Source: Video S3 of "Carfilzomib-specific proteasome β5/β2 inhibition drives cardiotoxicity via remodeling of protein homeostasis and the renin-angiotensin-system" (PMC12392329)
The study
The authors expose heart muscle cells to the myeloma drugs bortezomib (BTZ) and carfilzomib (CFZ), which block different sets of proteasome subunits, and compare contraction before and after 1 h of exposure.

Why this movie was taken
It belongs to a set of before/after recordings for solvent (DMSO), BTZ and CFZ. It probably shows the BTZ culture before drug (S3); if it is S4, the cells have had 1 h of BTZ (300 nM). The cells are neonatal BALB/c mouse cardiomyocytes, grown 3-4 days on laminin into a beating monolayer. No fluorescent marker is described; the picture is a greyscale view of the culture. Red marks are motion vectors computed by image-analysis software, showing local displacement; they are not a stain. Single panel. Recordings were about 10 s at 60 frames per second; no clock or scale bar is visible.

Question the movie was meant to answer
How do the cells in this monolayer move as they beat, where, in which directions and how strongly?

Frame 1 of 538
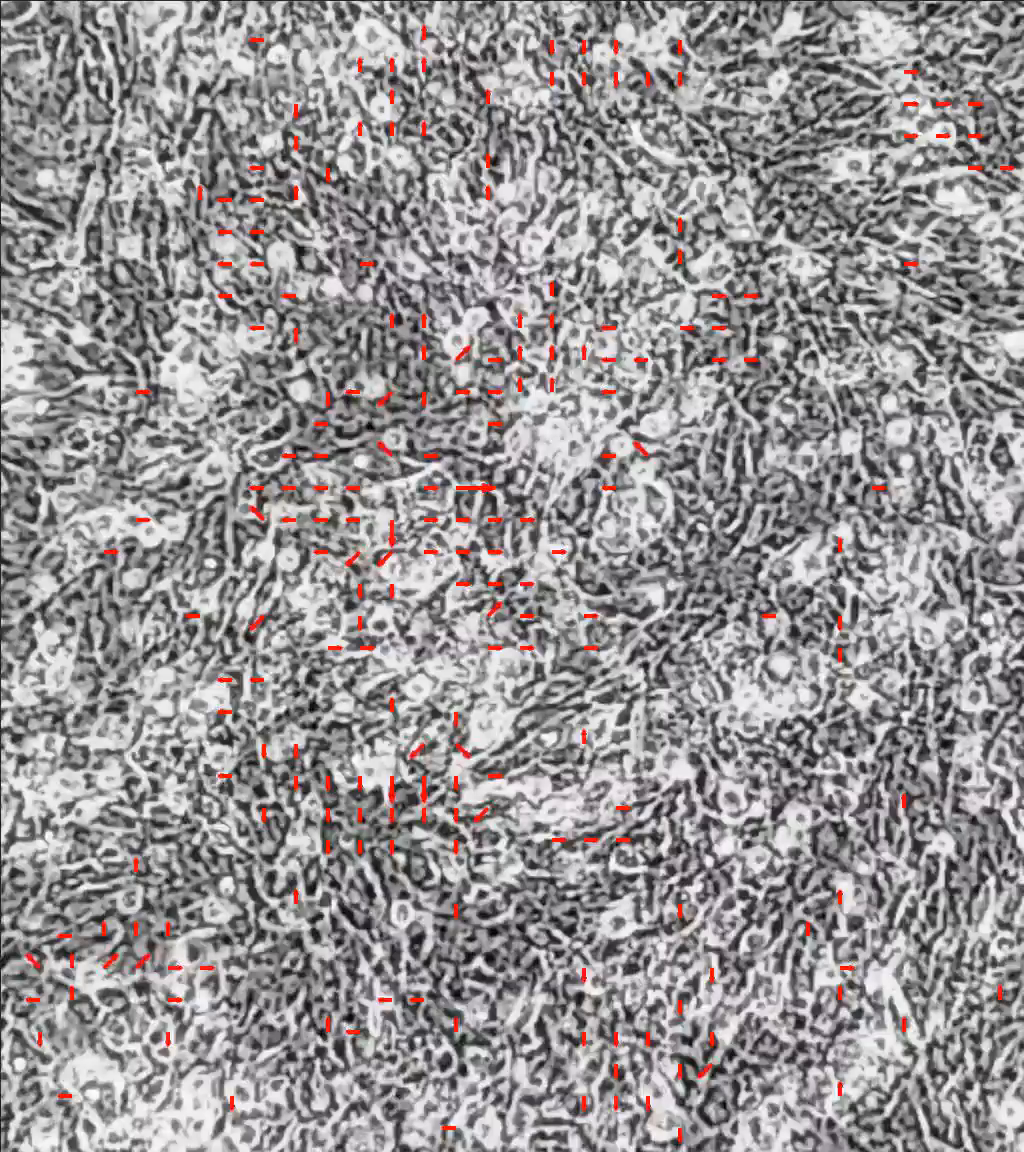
Neonatal mouse cardiomyocytes have spread into a crowded, probably confluent sheet, with elongated cells packed into bundles whose direction changes from one neighbourhood to the next. Brighter round bodies among them are probably rounded-up, dying or loosely attached cells, though without a marker I cannot separate myocytes from fibroblasts.

In such cultures, an action potential passes between myocytes through gap junctions. Calcium entering through L-type channels triggers release from the sarcoplasmic reticulum, and myosin then shortens the sarcomeres; calcium reuptake lets them relax. Adherens junctions and laminin-bound integrins transmit the force, so each cell also drags its neighbours. Proteasomes remove damaged and surplus proteins, including sarcomere components, and the study asks whether blocking them with bortezomib alters this beat within an hour. This is probably the pre-drug baseline.

At this instant the sheet is moving weakly and unevenly. Short vectors gather in patches, mainly through the centre and lower centre, where a few are longer, while much of the sheet carries none. Their mostly horizontal or vertical directions suggest displacements near the software's smallest step, so they poorly report the true shortening axis. Such weak motion fits a turning point: either rest, or the top of a beat where shortening gives way to relaxation. One frame cannot tell which.

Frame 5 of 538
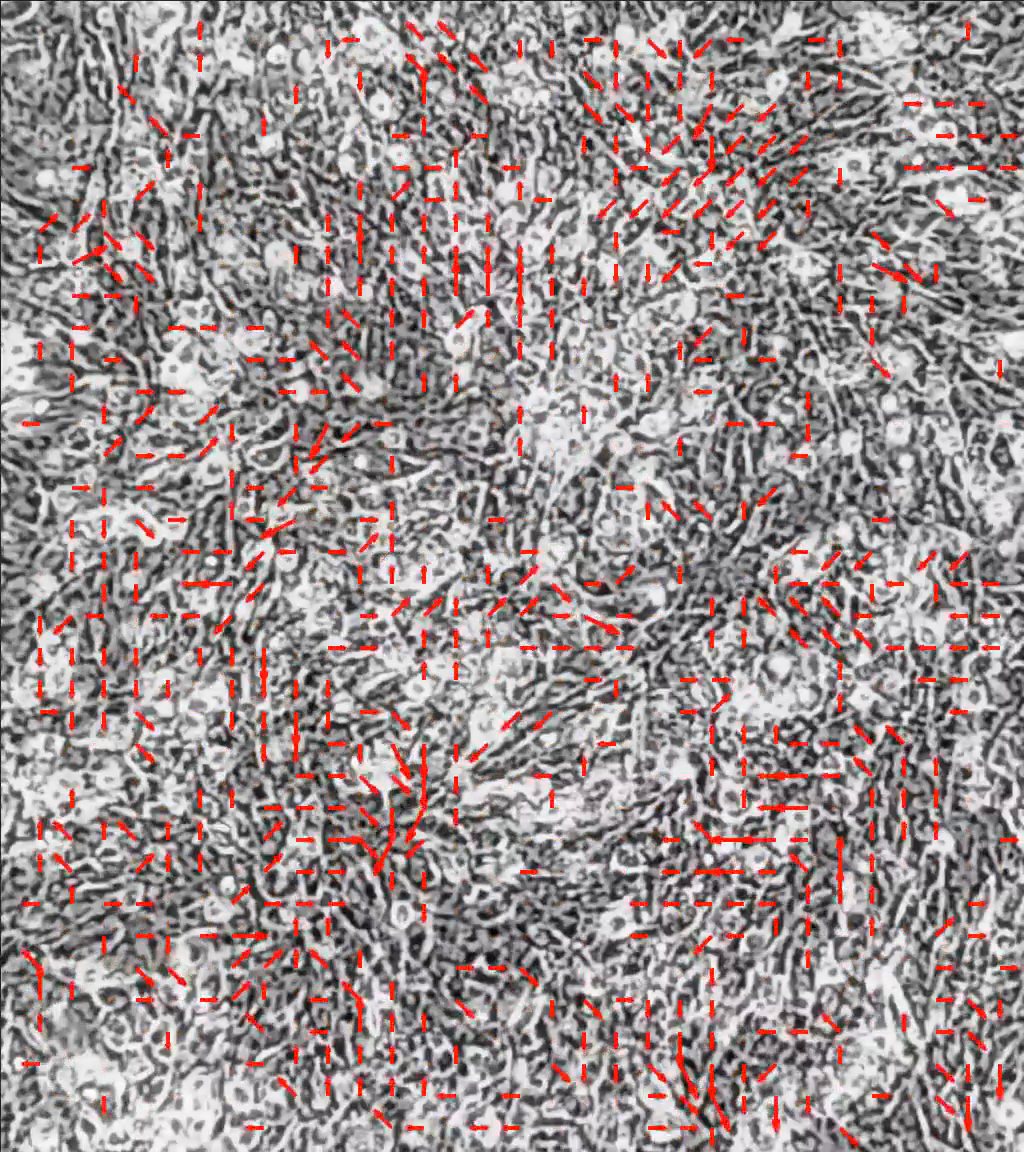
The sheet is relaxing. Over about 67 ms the cells recover roughly a third of their displacement from their resting positions, as expected when SERCA clears calcium, cross-bridges detach and stretched tissue recoils. Movement spreads from scattered patches to most of the monolayer largely by the next recorded frame (about 17 ms). Such a joint release fits myocytes excited together through gap junctions, although motion alone cannot trace the action potential or locate a pacemaker. The lower-centre bundle keeps moving down, and faster, so the first frame caught the start of this relaxation near peak shortening.

Neighbouring groups of myocytes recover in different directions. Above and below the lower-centre bundle, cells approach each other, while to its upper left and upper right, groups move apart. Tissue that was stretched between shortening groups is probably drawing together, while tissue that was compressed re-expands. By the end, the upper-centre group moves about twice as fast as at the start and other patches turn, hinting that neighbours release tension at different times. The beat's onset precedes the recording, so its order of activation cannot be read here.

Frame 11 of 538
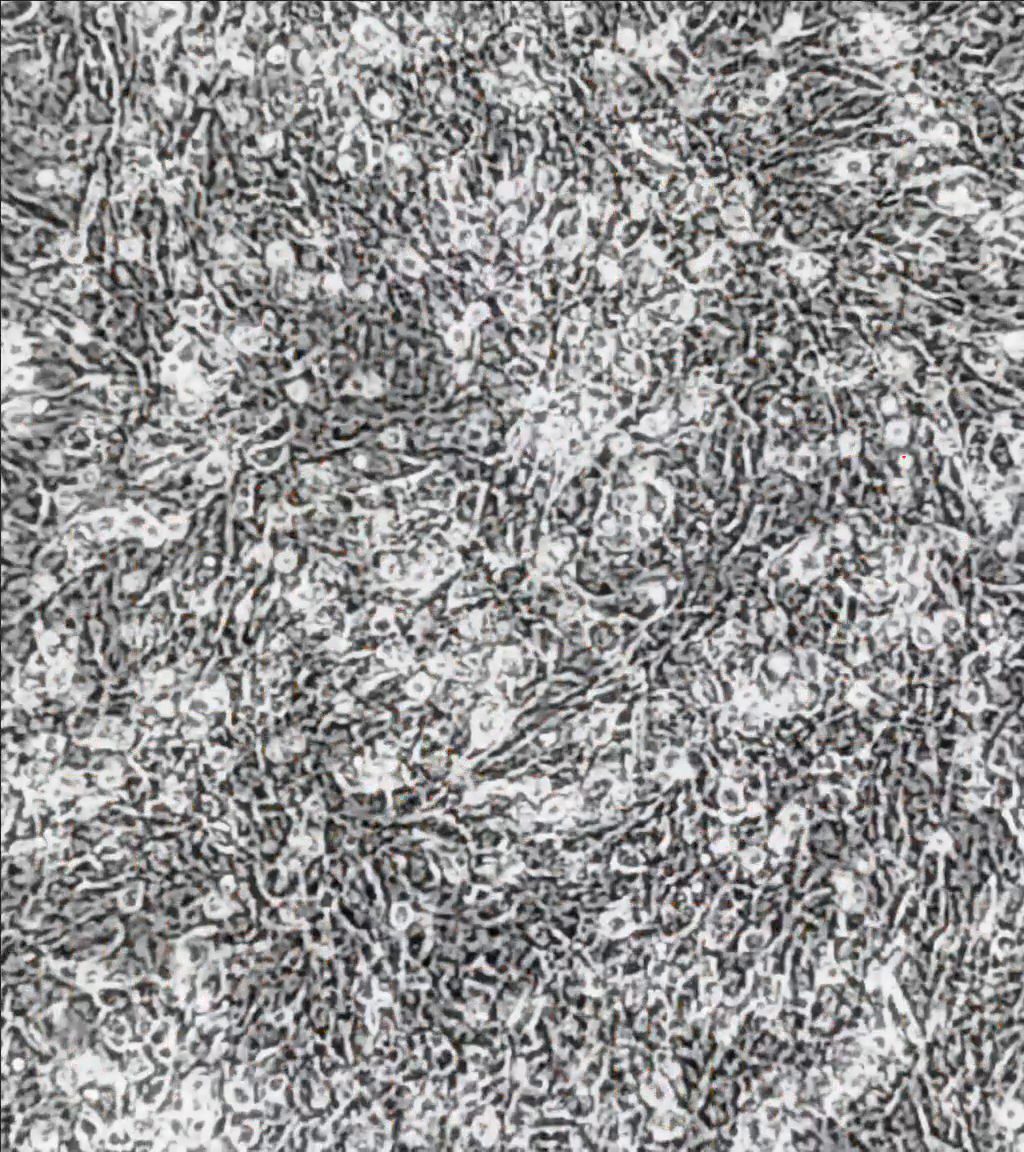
The sheet finishes relaxing and comes to rest. Motion stays widespread for about 33 ms, thins sharply over the next two recorded frames, and is essentially undetectable by the end of the 100 ms interval. Such a joint stop fits myocytes sharing one coupled beat.

The stop is not simultaneous. Upper-left and central groups fall quiet first, while cells along the right flank and in the lower-centre bundle keep moving. Right of centre, cells that were barely moving join late, pulled toward the centre. Longer-lasting tension in these cells, delayed activation or passive drag by recoiling neighbours could each explain this. In the lower-centre bundle, late displacements run obliquely along the cells' long axis, as expected if sarcomeres are re-lengthening along it.

The cells now hold still, probably at their resting length, with cross-bridge tension low and elastic forces in the cells, junctions and laminin attachments balanced. In such cells the membrane would meanwhile be drifting toward the next action potential, but nothing here reports voltage or calcium.

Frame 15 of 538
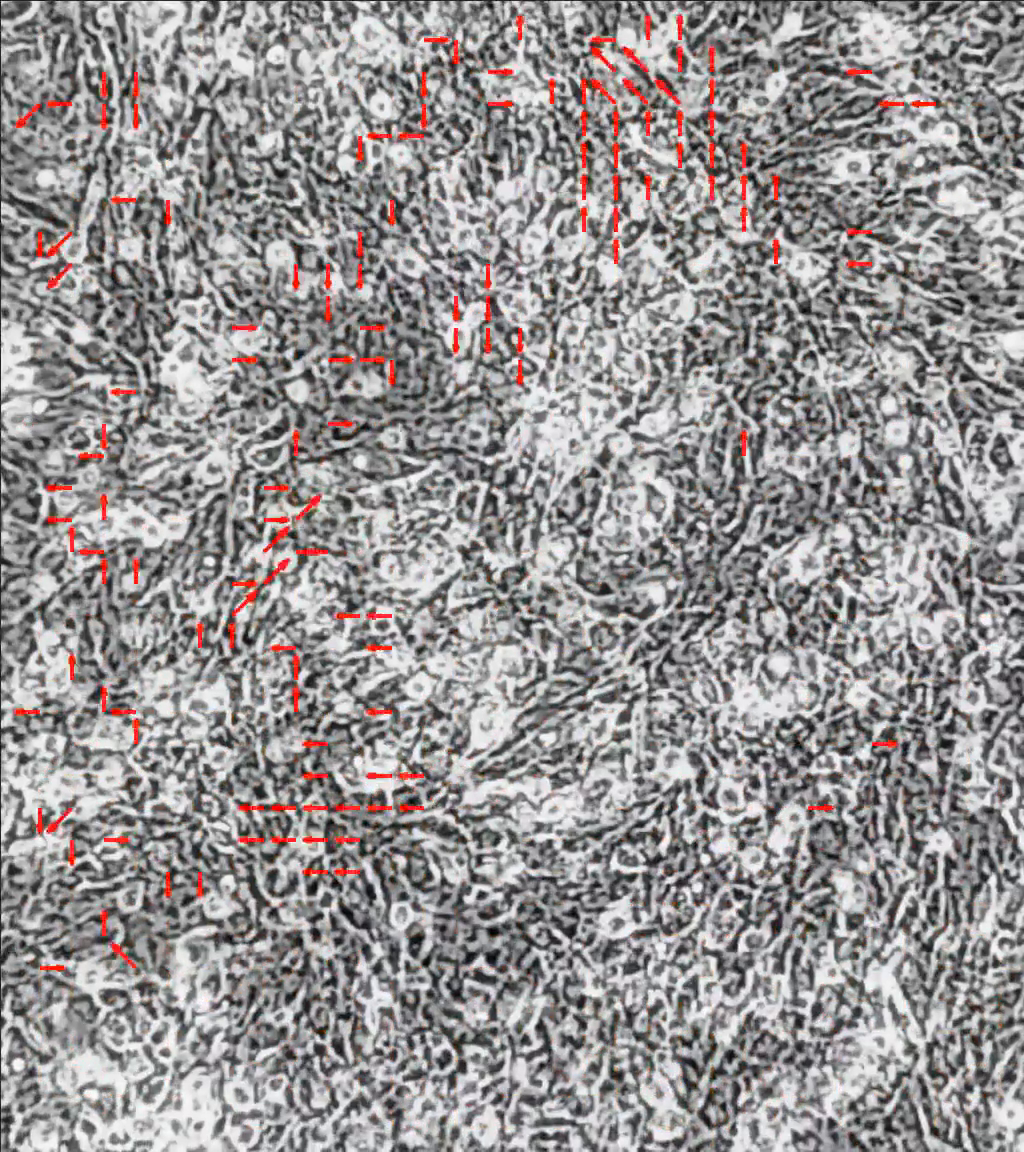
The sheet leaves rest and begins a new contraction after about 50 ms of near-stillness. The cells had settled, so renewed movement away from those positions is best read as shortening: in such cells an action potential would have released calcium, and myosin would be pulling again. The vectors look about two frames ahead, so they herald displacement that is still very small in the cells themselves.

The first visible movement is regional. The left half and a group above and right of centre appear first, while most of the right flank and the lower sheet carry no vectors yet. Left of centre, one bundle slides obliquely, roughly along its cells' long axis. The lower-centre bundle, which was among the last to settle, is already sliding left, so its late finish in the previous beat is not simply explained by late activation.

This patchwork need not be an activation sequence. Cells that will travel far cross the software's minimum detectable step sooner than cells that will barely move, and a stiff or tethered neighbourhood would appear late even if excited at the same moment.

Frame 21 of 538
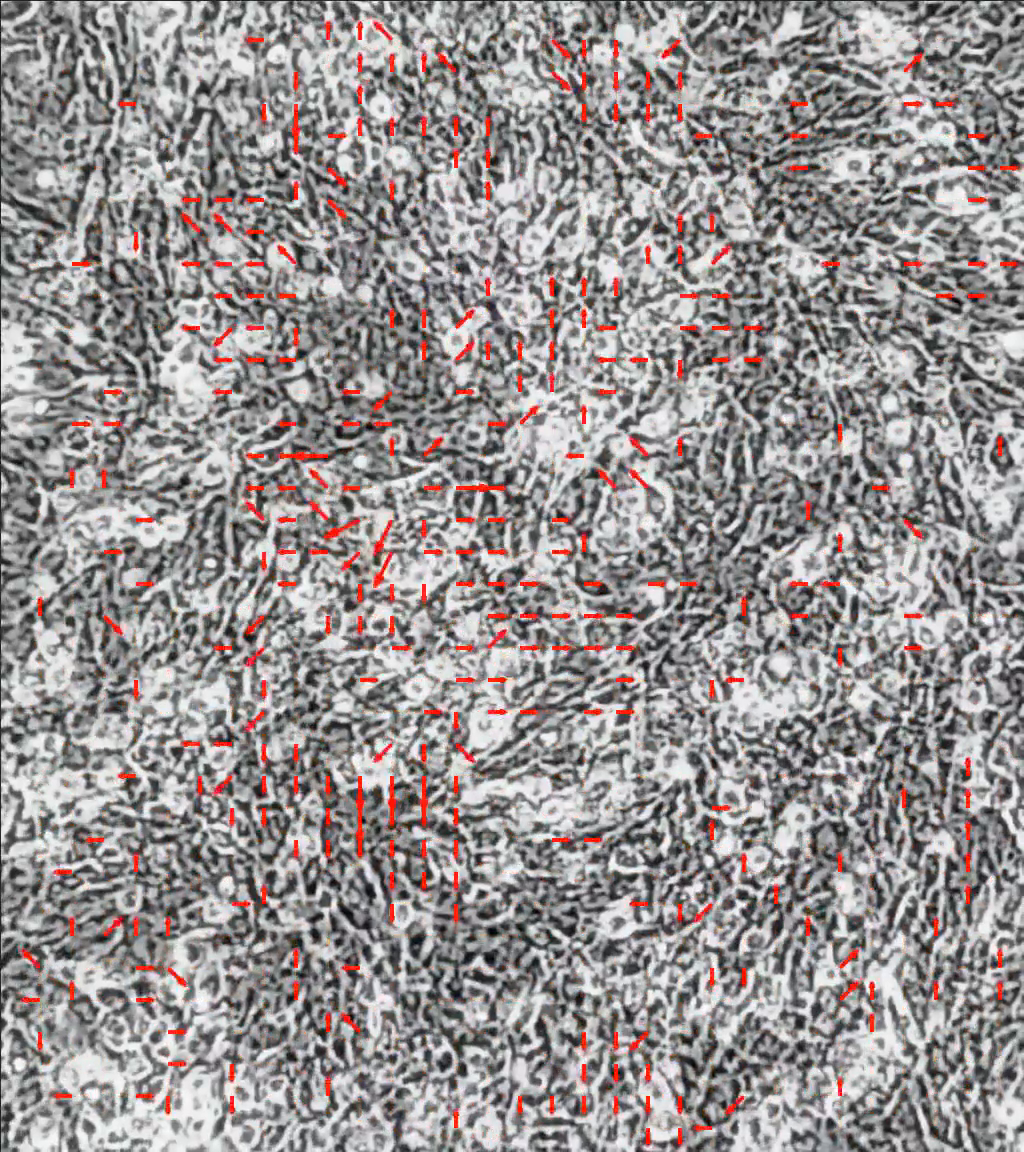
The sheet completes its contraction and begins to relax. Motion spreads over most of the monolayer by the next recorded frame, stays widespread for about 50 ms, nearly stops, then restarts in patches. The cells reach their greatest displacement about 70 ms after the onset. Cells left of centre, which first slid obliquely, and the lower-centre group, which ended its movement upward, now reverse. Reversal after so brief a stop suggests that myosin's pull is giving way as SERCA clears calcium, letting the stretched tissue recoil.

The stroke is much quicker than the recovery: the relaxation that opened the recording lasted roughly twice as long. Frame 1 showed a similar scatter of central and lower-central vectors, so it too probably caught the turn from shortening to relaxation. If that match is real, the cycle takes about 330 ms, near 3 beats per second; the next cycle should test this.

Upper-right and right-flank cells stop late at the end of shortening, as right-flank cells also did at the end of relaxation. A regional delay, electrical or mechanical, could produce both.

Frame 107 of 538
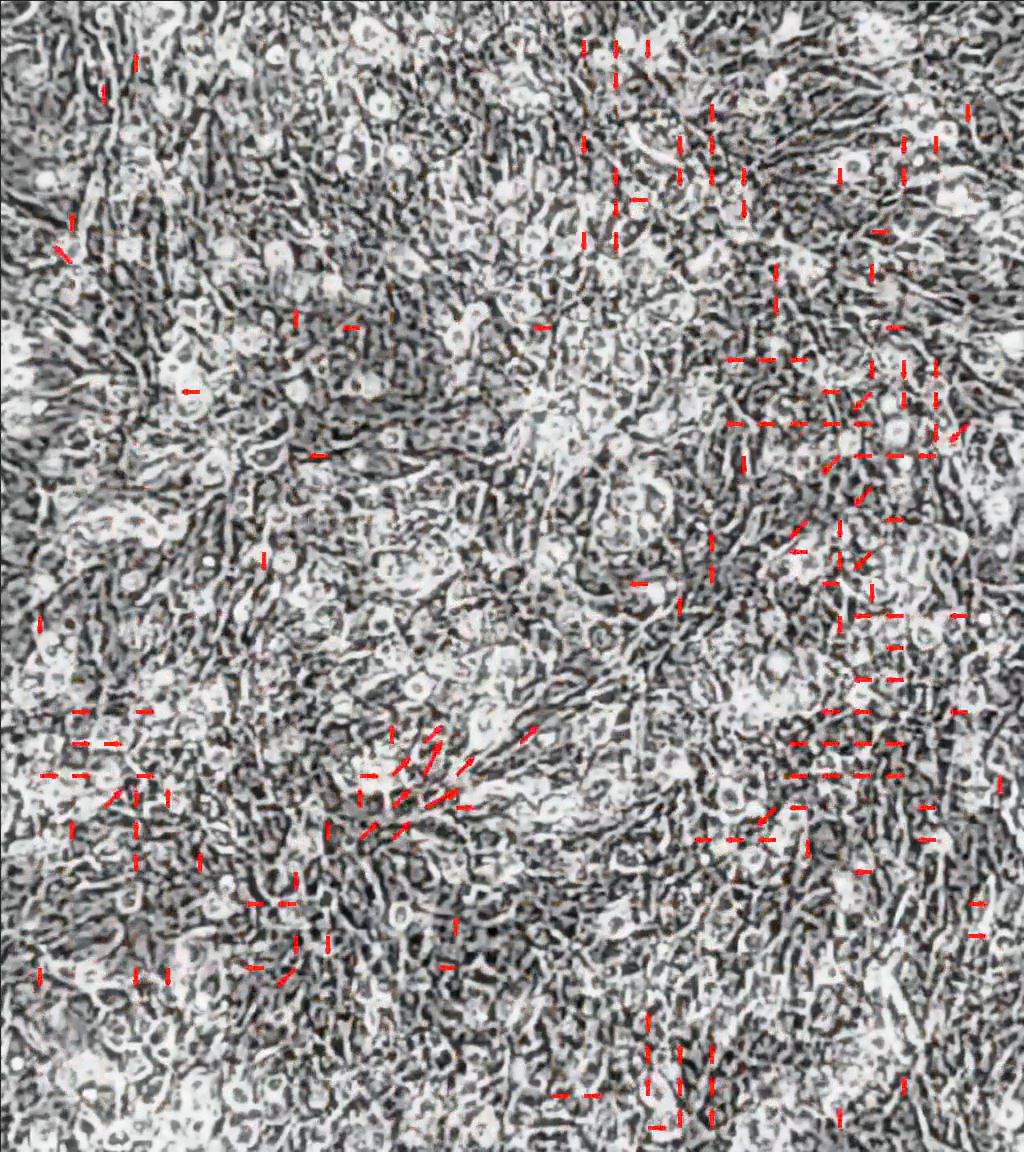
The sheet is finishing a relaxation after about four more beats, and its rhythm is steady. The same phase, with almost the same late-moving groups, recurs every 20 frames or so, which confirms about 3 beats per second. In each cycle the cells themselves shorten for about 70 ms, turn, relax for about 150 ms, then stay nearly still for about 110 ms. The faster stroke fits synchronised calcium release, and the slower one fits SERCA uptake with elastic recoil.

Myocytes in the lower-centre bundle do not simply retrace their path. They slide left, then up, return downward, and finally drift obliquely along the bundle. Neighbours probably release tension at different times and pull the bundle through a loop. The bundle and right flank again finish last, so this regional order is stable, whether electrical or mechanical in origin.

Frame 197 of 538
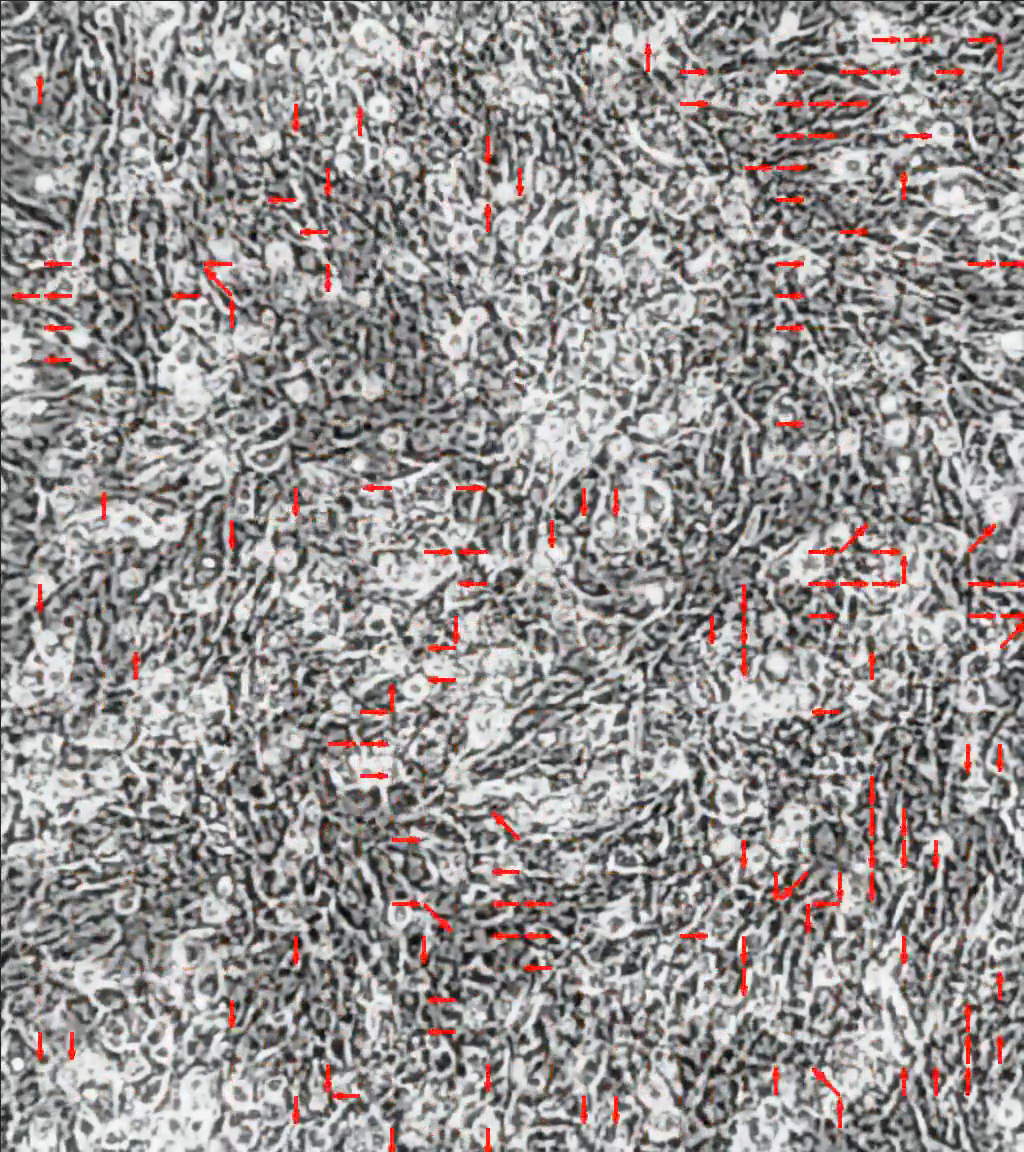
The sheet keeps its beat unchanged over 1.5 s, about four and a half cycles: it was finishing relaxation before and is now near peak shortening. Twenty frames earlier, many of the same neighbourhoods were moving the same way, so the period is still about 333 ms. Each phase lasts about as long as before, and cells show no lasting rearrangement. Such regularity suggests a stable pacemaker and similar calcium release and reuptake on each beat, though neither is measured here.

The turning point is again staggered. Most cells have almost stopped, while upper-right and right-flank groups still move. Below the lower-centre bundle, cells approach from both sides, probably because some myocytes there are still shortening as neighbours begin to yield. The bundle, which was sliding up and left, now has cells at its left end moving right, before the downward return seen one beat earlier. Its loop therefore recurs, pointing to fixed local differences in timing, stiffness or attachment rather than random motion.

